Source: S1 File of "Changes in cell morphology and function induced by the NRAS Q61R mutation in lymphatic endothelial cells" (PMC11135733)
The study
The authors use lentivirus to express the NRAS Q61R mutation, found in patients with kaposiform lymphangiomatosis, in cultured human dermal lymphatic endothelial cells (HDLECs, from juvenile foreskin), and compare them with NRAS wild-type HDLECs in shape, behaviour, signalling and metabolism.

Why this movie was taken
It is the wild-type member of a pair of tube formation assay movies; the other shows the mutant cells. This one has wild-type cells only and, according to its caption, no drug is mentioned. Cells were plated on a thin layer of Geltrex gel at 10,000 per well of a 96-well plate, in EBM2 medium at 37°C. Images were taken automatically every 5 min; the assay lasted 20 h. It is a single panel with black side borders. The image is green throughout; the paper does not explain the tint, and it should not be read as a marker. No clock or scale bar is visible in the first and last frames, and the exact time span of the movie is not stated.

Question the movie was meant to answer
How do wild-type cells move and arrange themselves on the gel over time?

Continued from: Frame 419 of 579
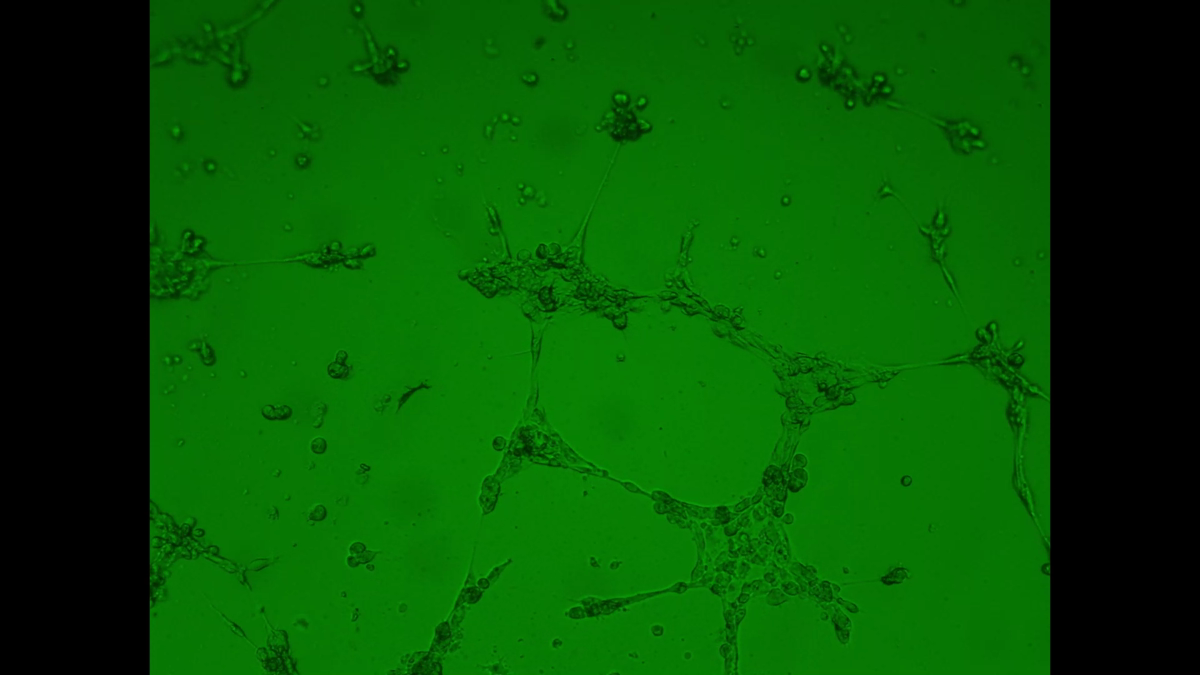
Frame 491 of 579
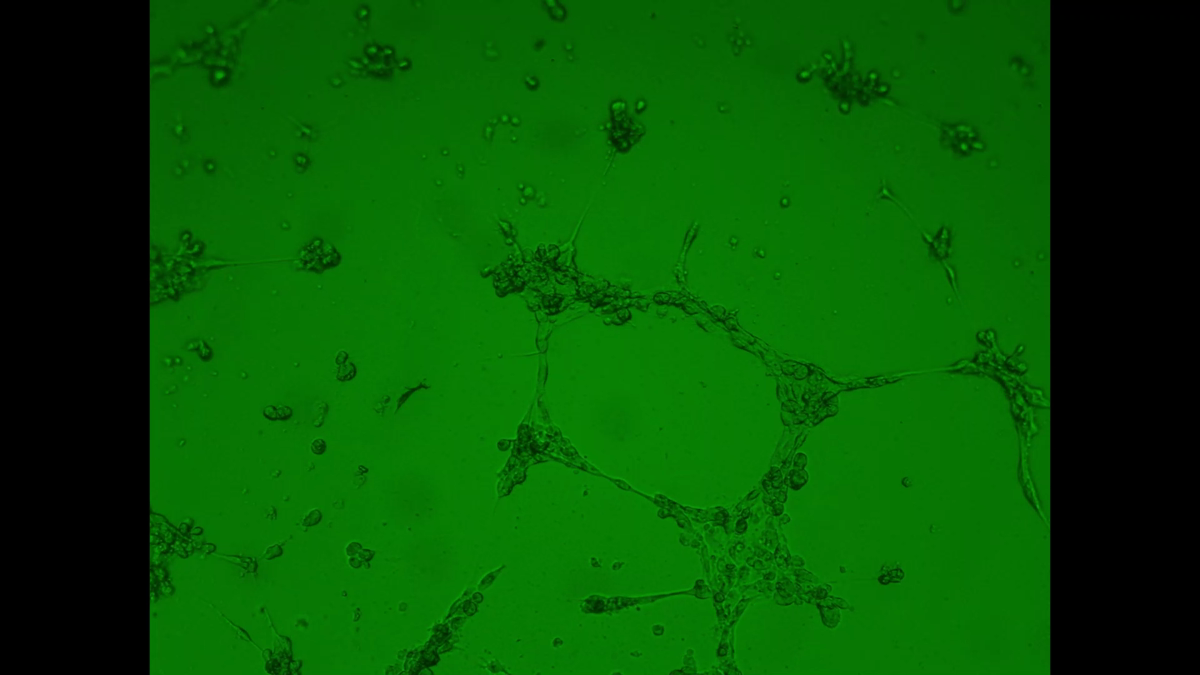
The lymphatic endothelial cells hold the central mesh in place while most side branches retract, so the network is still moving from exploration to consolidation. Its outline barely changes, probably because pulls around a closed, multiply anchored loop balance, whereas free ends have nothing to oppose contraction. The hub and the node opposite compact, and the gap in the cord between them tightens. The bridge to the lateral group keeps its taut span and now carries elongated cell material.

Poorly supported links give way. The spindle link just gained by an upper cluster snaps back at once, the lower arm's faint strand is lost as its end cell is drawn into the cluster, and the spindle cell above the lateral group loses its tether. The tethered side chain near the opposite edge rounds into a ball while its strand survives. Right at the end, the hub's long-lived tether to the group above parts within about 5 min, leaving a beaded stump on the group and a tapering one on the hub. This resembles rupture under load, though local detachment could do the same.

Outreach is mostly brief: the upper cord's protrusion persists, but a chain's end cell that stretches a process toward a nearby outlier withdraws most of it without recruiting it.

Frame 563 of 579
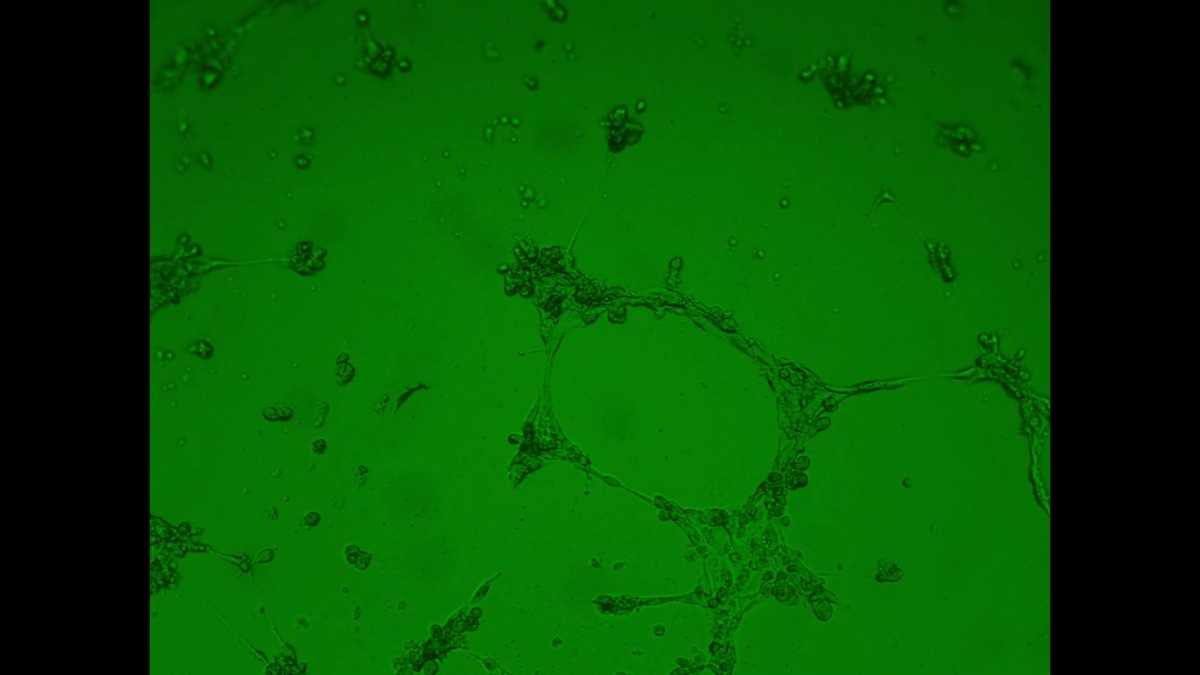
The lymphatic endothelial cells are now mainly consolidating: the central mesh survives, while most exploratory ends retract. The upper cord's protrusion shortens into a round-tipped stub early in the interval, and the chain's end cell draws back further from the outlier it had reached toward. A spindle cell above the lateral group loses its trailing process and compacts, and the fading link between two upper lateral clusters disappears.

One lost contact returns. The hub's broken tether leaves a clear gap at first, then a very fine strand spans it again along the same line by about two thirds of the interval. The cell may be following matrix or residual membrane left on the gel, or regrowing between the same anchors.

Within the loop, the hub absorbs a side cell and bunches up, while the notch in the cord beside it is bridged by elongated cells. The opposite node loosens, reversing its earlier compaction, and rounded cells stand out along its outer side. The inner border becomes a smoother arc, probably because shared tension straightens cells along it. The hub's lower bridge thins at mid-span as cell material shifts toward its ends, yet stays unbroken. Fewer new protrusions could reflect stable contacts, a stiffened or depleted gel, or declining cell health.

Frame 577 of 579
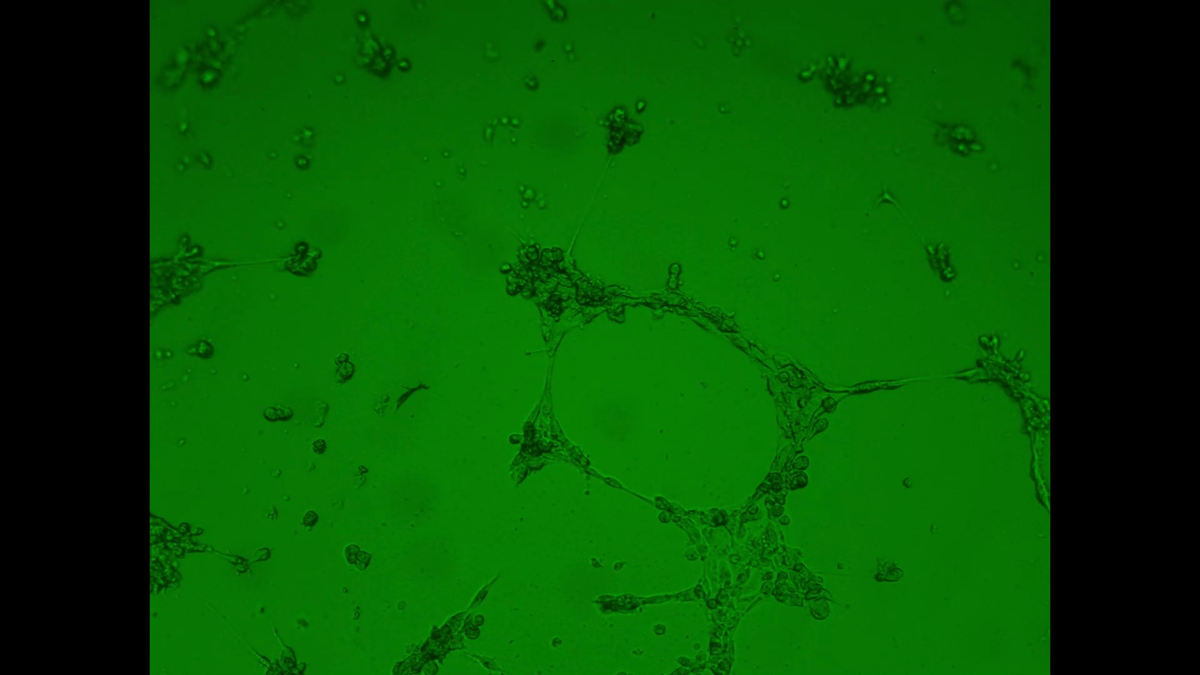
The lymphatic endothelial cells have reached a near-steady network: the central mesh, its thin hub bridge, the re-formed tether and the taut link to the lateral group all keep their form. Pulls around this closed, anchored loop probably remain balanced, so adhesion keeps pace with contraction even where the link is very thin. This stretch probably covers only about 25 min, however, so it is too short to prove that remodelling has ended.

Cells still adjust slightly within the framework. One rounded cell beneath the upper cord, next to the hub, flattens against it, while the larger ones hanging farther along stay put, as do those on the opposite node's outer side. The upper cord's stub neither regrows nor disappears, and the outlying round cells do not move.

Across the movie, wild-type cells gathered, linked, tested and lost contacts, then coarsened into one durable mesh with many unjoined clusters. This quiet end could mean mechanical balance or fading cell activity. These images show cords, but cannot establish that they contain lumens.

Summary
Wild-type lymphatic endothelial cells built a cord network by gathering, linking and then contracting. Integrin grip on the gel, actomyosin pull and VE-cadherin adhesion probably drive this, though none was imaged. The file shows 193 separate images, each held for three frames; at the stated 5 min per image it covers about 16 h of the 20 h assay.

Cells began round and scattered (frame 1), and their first grouping was probably mostly passive. By frame 47 (about 1.3 h) they were polarising and forming bridges, and by frame 89 (about 2.4 h) branching cords had appeared. An inert-looking fibre on the gel, and some loose fragments, slid toward the network until about frame 250 (7 h) and then stopped, so the cells probably dragged the gel while building. From frames 131 to 233 (about 3.6–6.4 h), cells joined separate cords while some links broke, re-formed or changed partners. By frame 419 (about 11.6 h), small spaces had closed, nodes had compacted and a large central loop was reinforced. Through frame 577 (about 16 h), the loop persisted while side branches shortened and several outlying links failed. Mechanical balance or declining cell activity could explain the late quiet.

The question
Wild-type cells move inward into clusters, elongate toward neighbours and align into cords, then remodel these into fewer, thicker structures. Frames 1 and 89 show the change from scattered round cells to branching cords; frames 233, 419 and 577 show network joining, coarsening and survival of one large loop beside many unjoined clusters.

The movie answers the descriptive question clearly for this field. It answers only partly for wild-type cells in general: this is one field, and forces, junctions, viability and lumens were not measured. Alone it cannot say what NRAS Q61R changes. The companion mutant movie shows a far more crowded field with rounded holes opening in it, so cell density or imaging could contribute to the difference.

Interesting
1. The closed loop lasts while free branches shorten (frames 233–577); its enclosed area falls only about 5% from frame 454 to the end. Balanced tension could stabilise it; I am fairly sure of the pattern, less of the cause. Laser-cutting one side, with traction force microscopy or myosin inhibition, would test this.

2. Thin links have different fates. The hub's tether to the group above lasts for hours, parts within about 5 min near frame 490 (13.6 h), and is spanned again along the same line by frame 541 (15 h). The link between two upper lateral clusters, present at 419, is gone by 577. Anchorage, load or cell health could decide, and a matrix or membrane track left behind could guide repair. The break and return are clear; the cause is not. Membrane, actin and laminin labelling with laser cutting would help.

3. Some round cells stay near the network without joining (frames 233–577), while others were recruited early, including one round cell that became a bridge by about frame 94. They could be dying, weakly adherent or beyond effective signalling range. Their persistence is clear; the cause is not. Viability dyes, integrin staining and single-cell tracking at varied seeding densities would separate these.

